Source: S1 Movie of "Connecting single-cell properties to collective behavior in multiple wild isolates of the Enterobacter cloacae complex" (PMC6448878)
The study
The authors isolated wild strains of the Enterobacter cloacae complex (Ecc), mostly from lakes and ponds, and compared how populations migrate through soft agar with each strain's single-cell swimming and growth.

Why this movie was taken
It documents the migration assay. Seven panels are stacked vertically and labelled Ecc1 to Ecc7, one wild strain each. About 10 µL of culture (about a million cells) was placed near one end of a rectangular well (80 by 30 mm) holding a layer about 2.5 mm thick of 0.26% agar in M9 minimal medium with glucose, succinate and amino acids, at 25°C. The movie does not state whether methionine was included; the standard medium contains it. Wells were imaged from below by a webcam with white LED side lighting; there is no fluorescent marker. Whiter pixels mean higher cell density against a black background. Frames are 10 min apart; the printed clock runs from 0 to 52 h. Scale bar 10 mm.

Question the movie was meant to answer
How does the distribution of cells in the well change over time after inoculation, and does it differ between strains?

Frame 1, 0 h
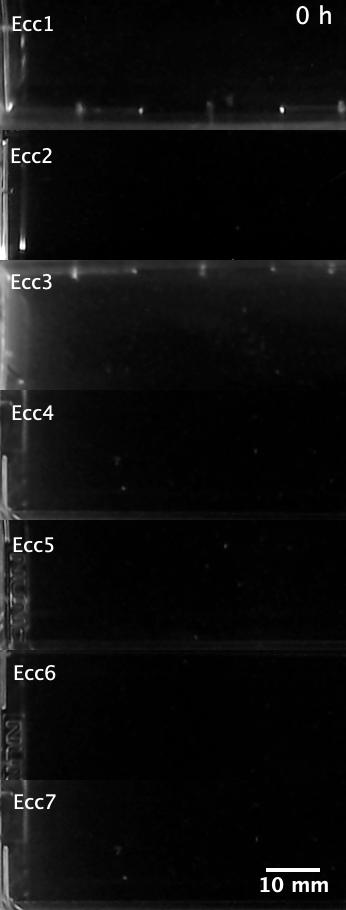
Each well holds one wild Enterobacter cloacae complex strain, about a million cells placed near one end of a soft agar layer whose pores are wide enough to swim through. Enterobacter is typically peritrichously flagellated: in the related E. coli, cells alternate runs and tumbles, and chemoreceptors acting through CheA and CheY suppress tumbling when attractant rises, with methionine-dependent receptor methylation providing the memory for that comparison. The amino acids here are both food and probable attractants. As cells multiply and consume them, they should carve a local gradient and climb it, so a dense band can advance into fresh medium while growth replenishes it. Spread therefore depends on swimming, sensing, consumption and division together, and the assay asks how seven isolates differ in that combination.

At 0 h no strain has established a recognisable population front. The agar beyond the inoculated end is nearly uniformly dark in most wells, meaning too few cells to scatter detectable light, not necessarily none. Ecc3 shows a curved haze at that end, which could be inoculum, but side lighting also brightens this well, so I would not read it as a head start. The bright marks along the walls are probably reflections. Gradients have presumably barely begun to form.

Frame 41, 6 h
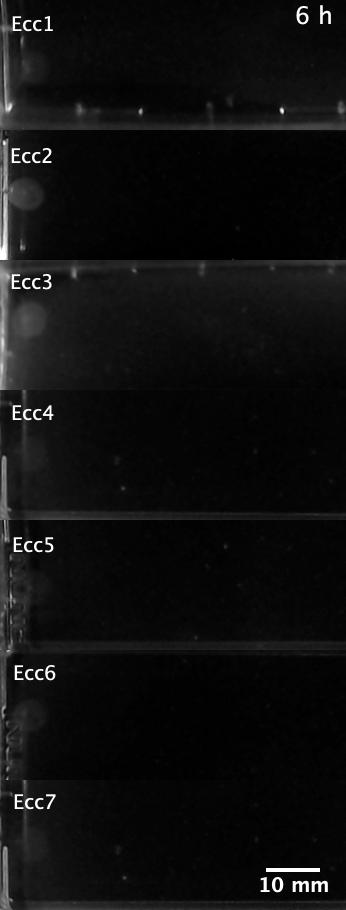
The populations are growing from undetectable numbers into visible colonies at the inoculation site, but none has yet sent a migrating band down the well. Ecc2 and Ecc3 become detectable first, as faint discs at about 3 to 4 h, and then brighten while staying roughly 6 mm across. Rising density with little change in width means division is outpacing outward spread. The discs are probably a combination of the footprint of the drop and some early swimming while cells were too sparse to see. Consumption presumably has to deplete attractant locally before cells have a gradient steep enough to climb.

Ecc6 and Ecc1 follow, faintly, by 5 to 6 h, while Ecc4, Ecc5 and Ecc7 are barely distinguishable. Shorter lag, faster division or a larger inoculum could explain the lead of Ecc2 and Ecc3; uneven lighting also makes brightness hard to compare between wells.

Ecc3's early haze faded before its disc appeared, so it was probably lighting rather than inoculum.

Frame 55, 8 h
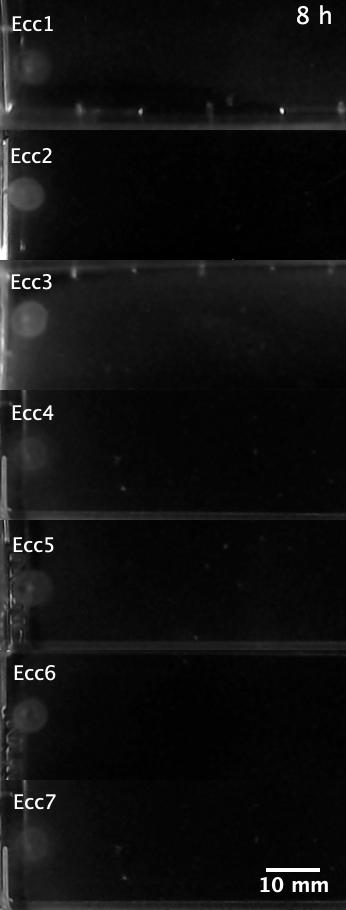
All seven strains have now grown into detectable colonies, but none has yet launched a band down the well. Ecc4, Ecc5 and Ecc7, barely distinguishable at 6 h, emerge gradually as faint discs, while Ecc1 and Ecc6 roughly double in contrast. Since these late discs appear in place at roughly the same size as the others, local division is probably raising an already spread population above the detection limit, rather than cells arriving by migration.

The two early strains are still multiplying too. Ecc2's disc gains about 60% in contrast and Ecc3's about 50% over these two hours, less than the doubling in Ecc1 and Ecc6, so growth is probably slowing first where cells are densest, perhaps for want of nutrient or oxygen. Brightness is not calibrated to cell number, so this comparison is only suggestive. Ecc3's margin also sharpens, with a slight rim. The rim could mean cells are beginning to gather where consumption has created an attractant gradient, or simply growing better beside fresh medium. A rim that stayed in place would not rule out migration, because cells too sparse to scatter visible light could already be leaving.

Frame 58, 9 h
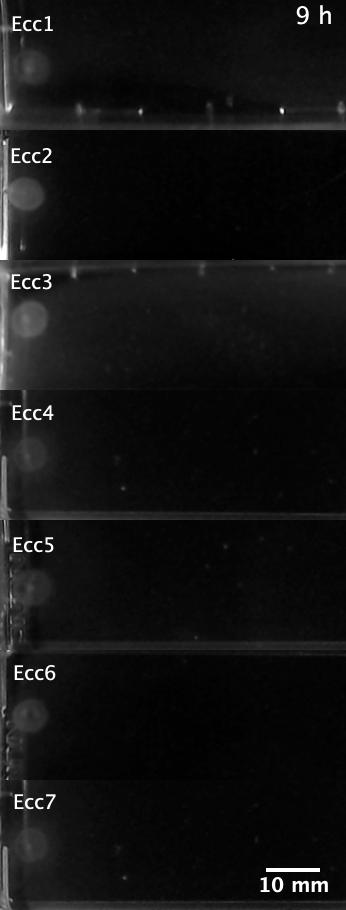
The colonies are still in their pre-band phase. All seven stay in place and no strain has sent a dense band into the agar. The rim on Ecc3 does not move outward over these three frame steps (about 30 min; the clock shows rounded hours), so it remains an edge enrichment rather than a travelling front. In E. coli, established chemotactic bands in soft agar typically advance by millimetres per hour, which would probably show here.

The cells keep dividing inside the discs: contrast rises by roughly a tenth in Ecc1, Ecc2, Ecc3 and Ecc5 and by nearly a fifth in Ecc4 and Ecc6, though lighting flickers by a few per cent. In liquid glucose medium the Ecc1 isolate grows at about 0.48 per hour (PMC8759663), which would give about a quarter more cells in this time, so growth in the densest discs may already be slowing. Ecc2's disc touches the near wall but does not change shape there.

Cells may be swimming throughout. A very faint halo around Ecc4's disc could be cells already leaving at low density, but half an hour is too short to separate it from lighting.

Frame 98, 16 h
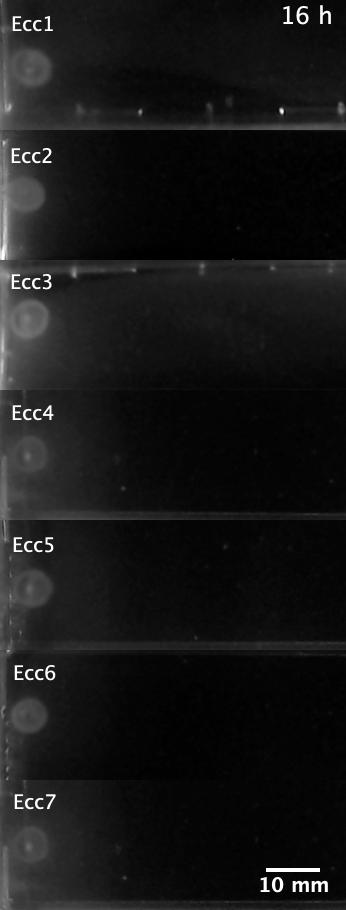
The populations now leave their colonies, as a dilute spreading cloud rather than a sharp band. In Ecc4 a faint halo gathers around the disc from about 8 to 10 h and reaches roughly 20 mm from it by 16 h, around 2 mm/h, with Ecc5 close behind. Ecc1, Ecc2 and Ecc6 show dimmer haze to about 15 to 18 mm. Each place brightens later the farther it lies from the disc, while the far end of the well barely changes, so this is an advancing population and not just a change in lighting. Uneven illumination still blurs its exact edge, most of all in Ecc3. Ecc7 resembles Ecc4 and shares its fixed specks, so I would not count it as independent.

Meanwhile the discs widen by well under a millimetre and several gain a brighter centre, so many cells stay behind, perhaps still dividing or trapped where the drop entered. The emigrants are probably climbing shallow gradients made by consumption, dividing as they go, though unguided swimming plus growth could also give a front with no crest.

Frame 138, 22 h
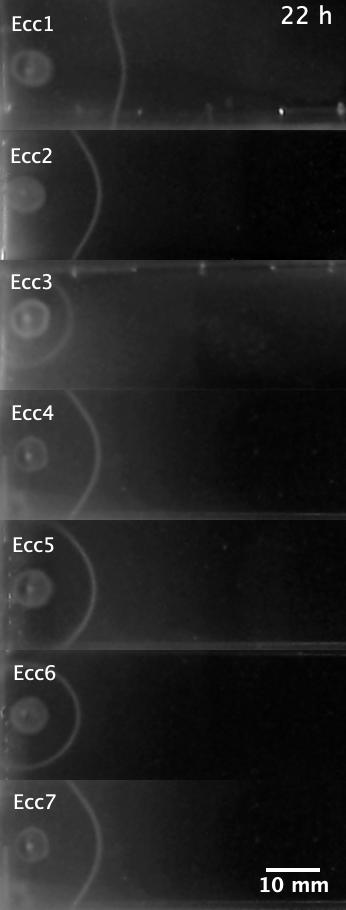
The populations now launch dense travelling bands into agar that their dilute emigrants have already entered. A thin dense ring detaches from each disc at about 17.5 h in Ecc1, 19 h in Ecc2, Ecc4 and Ecc5, 19.5 h in Ecc6 and 21 h in Ecc3, while the discs stay put. Ecc1's front speeds up to roughly 3.3 mm/h and Ecc4's holds near 2.5 mm/h; Ecc7 still duplicates Ecc4.

The haze seen at 16 h keeps advancing well ahead of the rings. In Ecc4 it veils fixed specks some 16 to 17 mm from the disc by 19 to 20 h, whereas the ring is only about 12 mm out at the end, and agar just ahead of each ring is nearly as bright as agar behind it. Glare may add to that brightness, but it would not explain specks fading this early. Each ring is therefore a crest on an existing population. A crest fits cells climbing a self-made gradient better than random swimming plus growth; perhaps the dilute cells follow one attractant and the crest another, as successive bands can in E. coli.

Once a ring meets the side walls it can only move lengthwise, so Ecc1's front is already flattening. Ecc3 grew visible among the first yet launches its ring last, so early density alone does not set departure.

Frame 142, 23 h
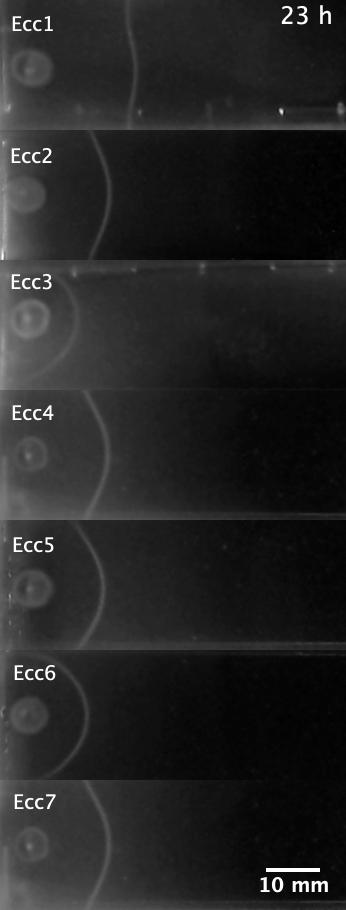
The bands are now travelling steadily while the side walls reshape them from rings into fronts that can only run lengthwise. Over these 40 min the leading point of Ecc1 advances about 2 mm (3 mm/h), and those of Ecc2, Ecc4, Ecc5 and Ecc6 about 1.5 to 1.8 mm, without obvious pauses. Each band stays thin, so cells are keeping together, probably because laggards meet a steeper attractant gradient than leaders.

The ends of the bands at the walls move faster than their middles, most clearly in Ecc1, Ecc2 and Ecc4, so the arcs flatten. This need not mean faster swimming there: a front advancing perpendicular to itself and meeting the wall obliquely sweeps along it quickly. Ecc6's ring now also reaches its walls.

Ecc3 covers only about 1 mm, so it is slower as well as late. Weaker swimming or sensing, slower attractant consumption, or a band still accelerating could explain that. The discs hardly change; their remaining cells contribute no visible second band yet.

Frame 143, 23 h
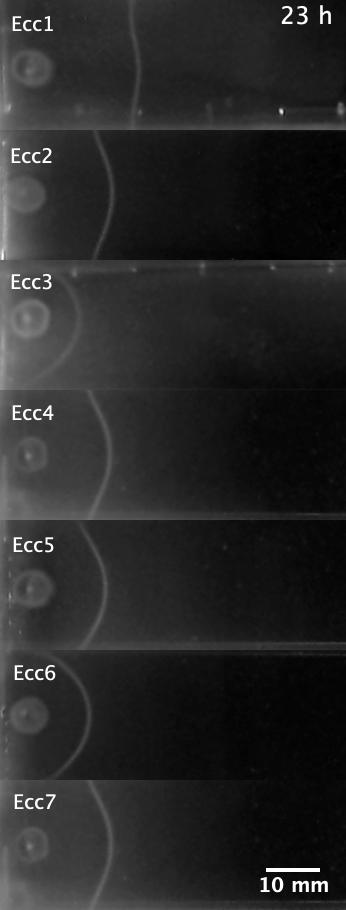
The bands simply keep travelling. Over this single 10 min step the leading cells of Ecc1 and Ecc2 move about 0.5 mm and those of Ecc4, Ecc5 and Ecc6 roughly 0.4 to 0.5 mm, while Ecc3 again gains least, perhaps 0.3 mm. These shifts are only two or three pixels, so they confirm direction and approximate pace but cannot rank the similar strains. Ecc3 shows no clear acceleration yet.

The wall contacts support the geometric reading of flattening. Ecc6's ring, which meets its walls most obliquely, appears to sweep along them by a millimetre or more, whereas Ecc1's nearly straight front moves about equally at its edges and middle. Cells need not swim faster near the walls to produce that pattern.

Each band stays thin and similarly bright, so attractant consumption and gradient climbing probably remain balanced, with little net change in cell number over so short a time. The discs do not visibly change.

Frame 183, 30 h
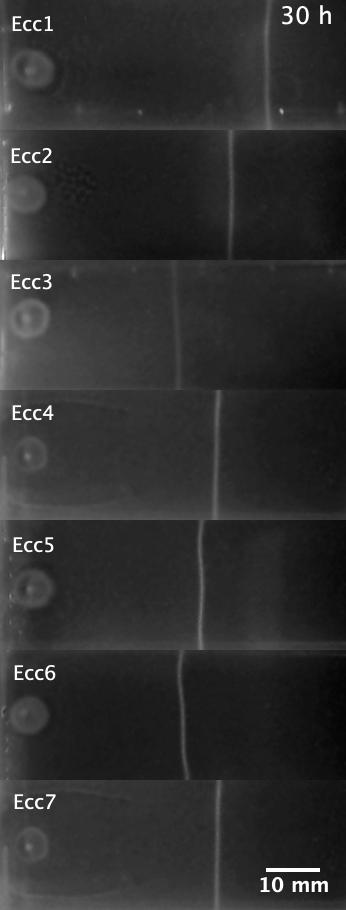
The bands have settled into nearly straight crests that sweep down the wells and stay thin over about 6.5 h and 17 to 24 mm, which fits continuous consumption of attractant sharpening the gradient. Dilute cells still lead them: at any place the haze is half risen 4 to 8 h before the crest arrives, and brightness just ahead of the crest nearly equals that behind. Most cells behind a band were therefore probably in place before it passed, rather than shed by it.

Ecc1 remains fastest at about 3.6 mm/h, Ecc2 averages near 3.3, Ecc4 near 3, and Ecc5 and Ecc6 about 2.6 to 2.7. Ecc3's crest accelerates from about 2 to nearly 3.5 mm/h and almost catches Ecc6, so its earlier slowness was not a fixed limit on swimming. Its dilute cells were never so late, so its crest is closing on cells already ahead; why it speeds up is unknown.

Far behind the bands a second behaviour begins. In Ecc2, and more faintly Ecc1, cells beside the disc break into fine speckles from about 30 h, while in Ecc4 faint lines form near the side walls from about 29 h.

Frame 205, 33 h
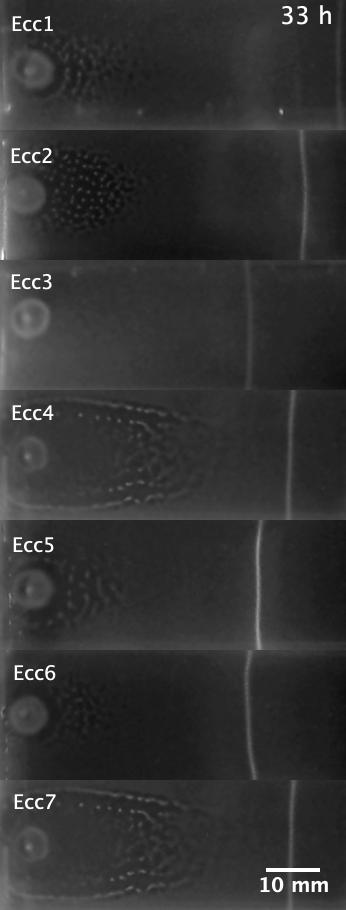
The cells behind the bands are now gathering into clumps, a second collective behaviour far from the leading crest. In Ecc2, the speckles beside the disc become dense spots separated by dark gaps, and the spotted zone reaches about 22 mm. Ecc1 is close behind, then Ecc5 and Ecc6 from about 32 to 33 h. Ecc4 instead forms lines near its side walls that break into spots before much of the middle begins to fill in near 33 h. Ecc3 shows none. The dark gaps suggest cells are drawn from their surroundings rather than only dividing in place. Models of E. coli attribute such spots to cells swimming toward aspartate they secrete themselves (PMC3789734). The Ecc1 isolate also forms spots on minimal agar with glucose and no added succinate (PMC8759663), so a secreted attractant is likely but its identity is open, and low oxygen could contribute.

The bands keep running. Ecc1 to Ecc4 each gain about 13 to 14 mm, with Ecc4 speeding up to about 3.7 mm/h and Ecc3 drawing level with Ecc6, which gains 12 mm. Ecc5 gains only about 10.5 mm despite its dense band.

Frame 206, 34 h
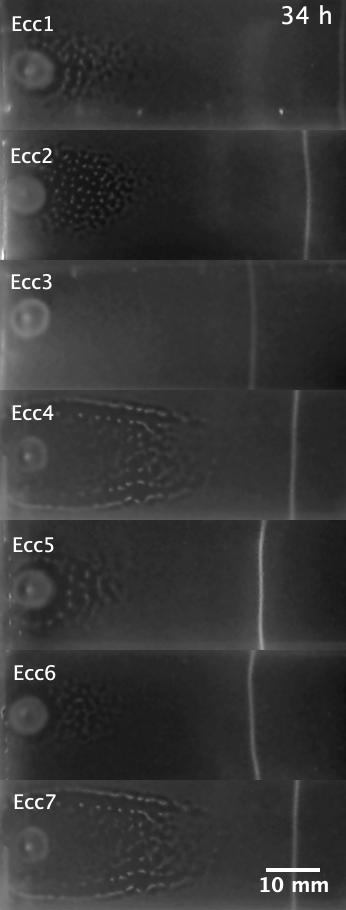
The populations continue both behaviours with little change over this one 10 min step. In all the distinguishable strains the leading band moves on by about 0.5 mm, roughly 3 mm/h. Each band keeps its thin crest, so gradient climbing and consumption still seem matched. This shift is too small to rank strains, or to show whether Ecc5 is still slower.

Behind the bands, the existing clumps barely move. Contrast rises a little between clumps and gaps in most strains, but every well also brightens by several per cent at this step, so only part of that is cells gathering. Over the preceding hour the same trend is steady: in Ecc5 spots and short arcs hold their places while fainter ones become clearer beside and ahead of them. The pattern therefore spreads as new areas of cells begin to gather, rather than by clumps travelling, which fits a local attraction signal crossing threshold later in some places than others.

The broad haze some 15 mm behind Ecc1's front, with a weaker one in Ecc2, has kept its place since about 30 h while the band moved on by 13 mm or more. It is therefore probably uneven lighting on scattering cells and not a second group of swimmers.

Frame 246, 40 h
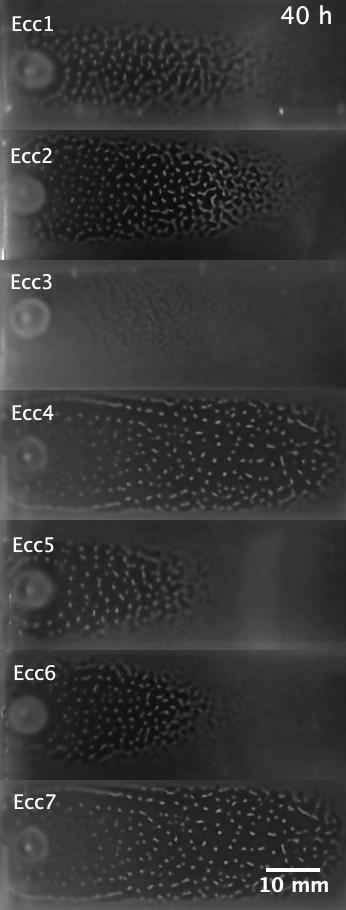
The populations have run their leading bands out of view and are now reorganising the cells that remain. Ecc1's band leaves first at about 34 h, then Ecc2's and Ecc4's by about 36 h. Those of Ecc3, Ecc5 and Ecc6 follow at about 39 h, still thin and moving at 3 to 3.5 mm/h.

Clumping spreads down every well in the same direction as the band, hours later: about 26 to 30 mm in Ecc1 and Ecc2, but nearer 16 mm in Ecc5. At a given place it follows the band by 10 to 11 h in Ecc1, 7 to 9 h in Ecc2, and only 4 to 6 h over the far half of Ecc4, where much of the middle patterned almost at once. Ecc3 joins at about 37 h, only as a faint texture. Cells at the pattern's edge first form short lines or a network, which then resolve into separate spots. This fits gathering toward a self-secreted attractant once local cells have grown and conditions have changed, with a delay that differs between strains.

Ecc4's spots near the disc keep their places and contrast, so nothing suggests they are dispersing. The hazes in Ecc1, Ecc2 and Ecc5 all stay put, as lighting would and a moving band would not.

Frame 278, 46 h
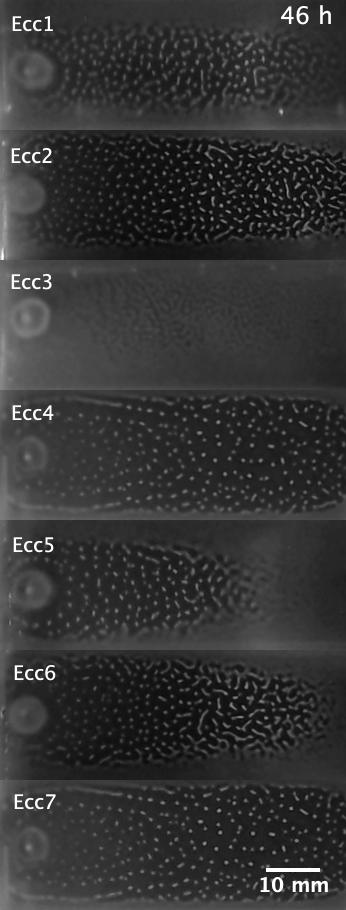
The remaining cells are still breaking up into clumps, and this change moves down the wells as a wave although the clumps themselves shift by no more than about 0.2 mm. Patterning passes out of view in Ecc4 by about 41 h and in Ecc2 by about 44 h. Ecc6's edge covers roughly 20 mm at about 4 mm/h, slightly faster than its earlier band, so the delay between band and clumping shrinks from 9 to 10 h near the disc to about 7 h far from it. Ecc5's edge advances nearer 2.5 mm/h and stays 10 to 11 h behind its band. Time since the band passed is therefore not a fixed clock. Cells probably begin to gather when local density, food or oxygen reaches a threshold, and cells that arrived ahead of the band could bring that forward. Ecc3's weak texture only extends.

In Ecc2, a faint network sharpens into lines that fragment into spots over several hours, though some lines and loops persist near the wall. Cells probably drain along each line toward local maxima, emptying the gaps.

Ecc4's spots hold their places from the disc to the edge of view.

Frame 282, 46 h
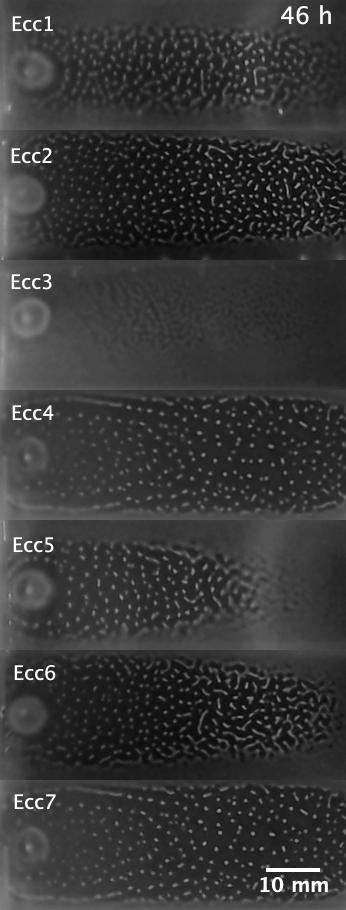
The remaining cells keep gathering at the far edge of the patterned zone, while older clumps barely change over these 40 min. In Ecc6 the edge moves on by roughly 2 mm, about 3 mm/h, as cells in the faint speckle ahead collect into a connected network of short lines. Behind it, the same lines and spots stay in place, so cells probably drain from lines into spots much more slowly than they first gather. Ecc5's edge sharpens and advances by one to three millimetres, a figure made uncertain by a step in that well's brightness. Ecc1's faint far texture becomes clearer, and Ecc3 stays weak.

Ecc6's patterned zone is bullet-shaped, with cells near the walls lagging several millimetres, or two to three hours, behind the middle, although its band passed nearly straight. This is further evidence that time since the band passed is not the whole trigger. Agar depth, oxygen supply or cell density near the walls might delay signalling, though wall glare could hide weak clumps.

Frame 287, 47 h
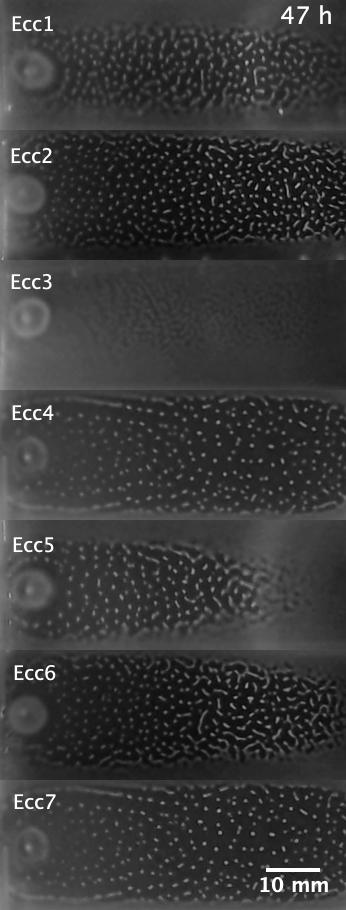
The remaining cells continue to gather at the edge of each patterned zone. Over these 50 min Ecc6's edge gains at least 2 mm and runs out of view, while cells along its flanks also clump, the pattern there advancing by one to three millimetres. The lag near the walls is therefore a delay, not a failure to respond, as expected if conditions there take longer to reach the threshold for aggregation.

Ecc5's edge also moves on, by roughly 2 to 3 mm, so it keeps about the pace it has had for several hours. Ahead of it, small dark gaps in the haze become clearer while bright clumps are still poorly defined. Local clearing is hard to explain by growth alone, so it supports cells swimming out of the gaps toward neighbouring maxima, probably up a secreted attractant.

In Ecc2 some far lines appear to shorten toward spots, but Ecc6's older lines mostly persist. Ecc4's spots hold their positions, so the mature pattern changes little on this timescale. Ecc3 remains only weakly textured.

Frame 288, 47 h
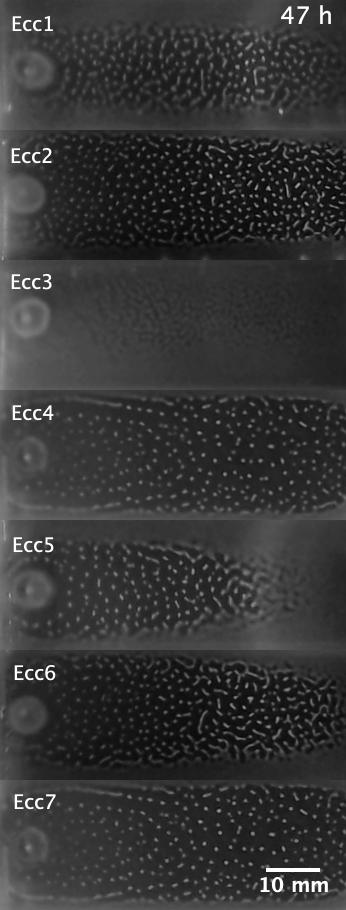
The remaining cells hold their pattern over this interval, with no clear change in any strain. Near Ecc2's disc, the same spots and short lines stay in place, typically about 1.4 mm from their nearest neighbour, with no convincing merging, splitting or new clumps. Ecc5's edge moves by no more than about half a millimetre, which a single 10 min step cannot distinguish from its steady pace.

Still, persistence is informative. Freely swimming bacteria would probably spread out of clumps well under a millimetre wide within tens of minutes to a few hours, so spots that have lasted many hours need something to hold them. Continued secretion and uptake of an attractant could keep drawing cells back. Cells may also stop swimming where they are crowded: in spots formed by the Ecc1 isolate, microscopy found immotile cells inside and motile cells around them, with individuals switching between the two states (PMC8759663). A pattern simply frozen by lost motility as food or oxygen ran out is a third possibility. Density images alone cannot separate these, so a steady pattern does not establish that signalling continues.

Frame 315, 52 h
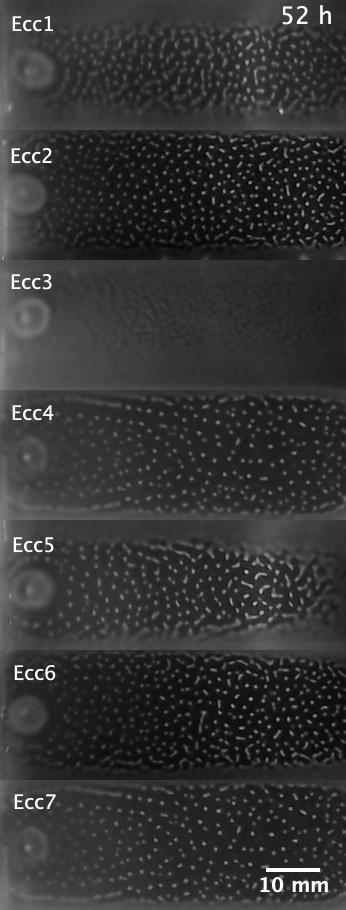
The remaining cells are still reorganising: over these 4 to 5 h lines resolve into spots in Ecc6 and more gradually in Ecc2, while new gathering spreads down Ecc5. Many of Ecc6's branched lines shorten, break and leave compact spots near where they lay, with little merging; the share of elongated clumps in its far half falls from nearly one half to about one quarter. This fits an attractant-secreting line being unstable: slightly denser stretches secrete more, so neighbouring cells drain toward them. A few long lines and some wall segments persist, so local supply or density probably affects the pace.

Ecc5's edge advances roughly 9 mm, near 2 mm/h, as haze becomes dark gaps and short lines and then spots, with its flanks still lagging.

This continued rearrangement makes a wholly frozen pattern unlikely in Ecc6 and Ecc2. Ecc4's spots, however, hold their places and could be either maintained or immotile. Ecc3 stays weakly textured although its faint band travelled as fast as most, so rapid migration does not ensure strong clumping; bright side lighting also reduces contrast in its well.

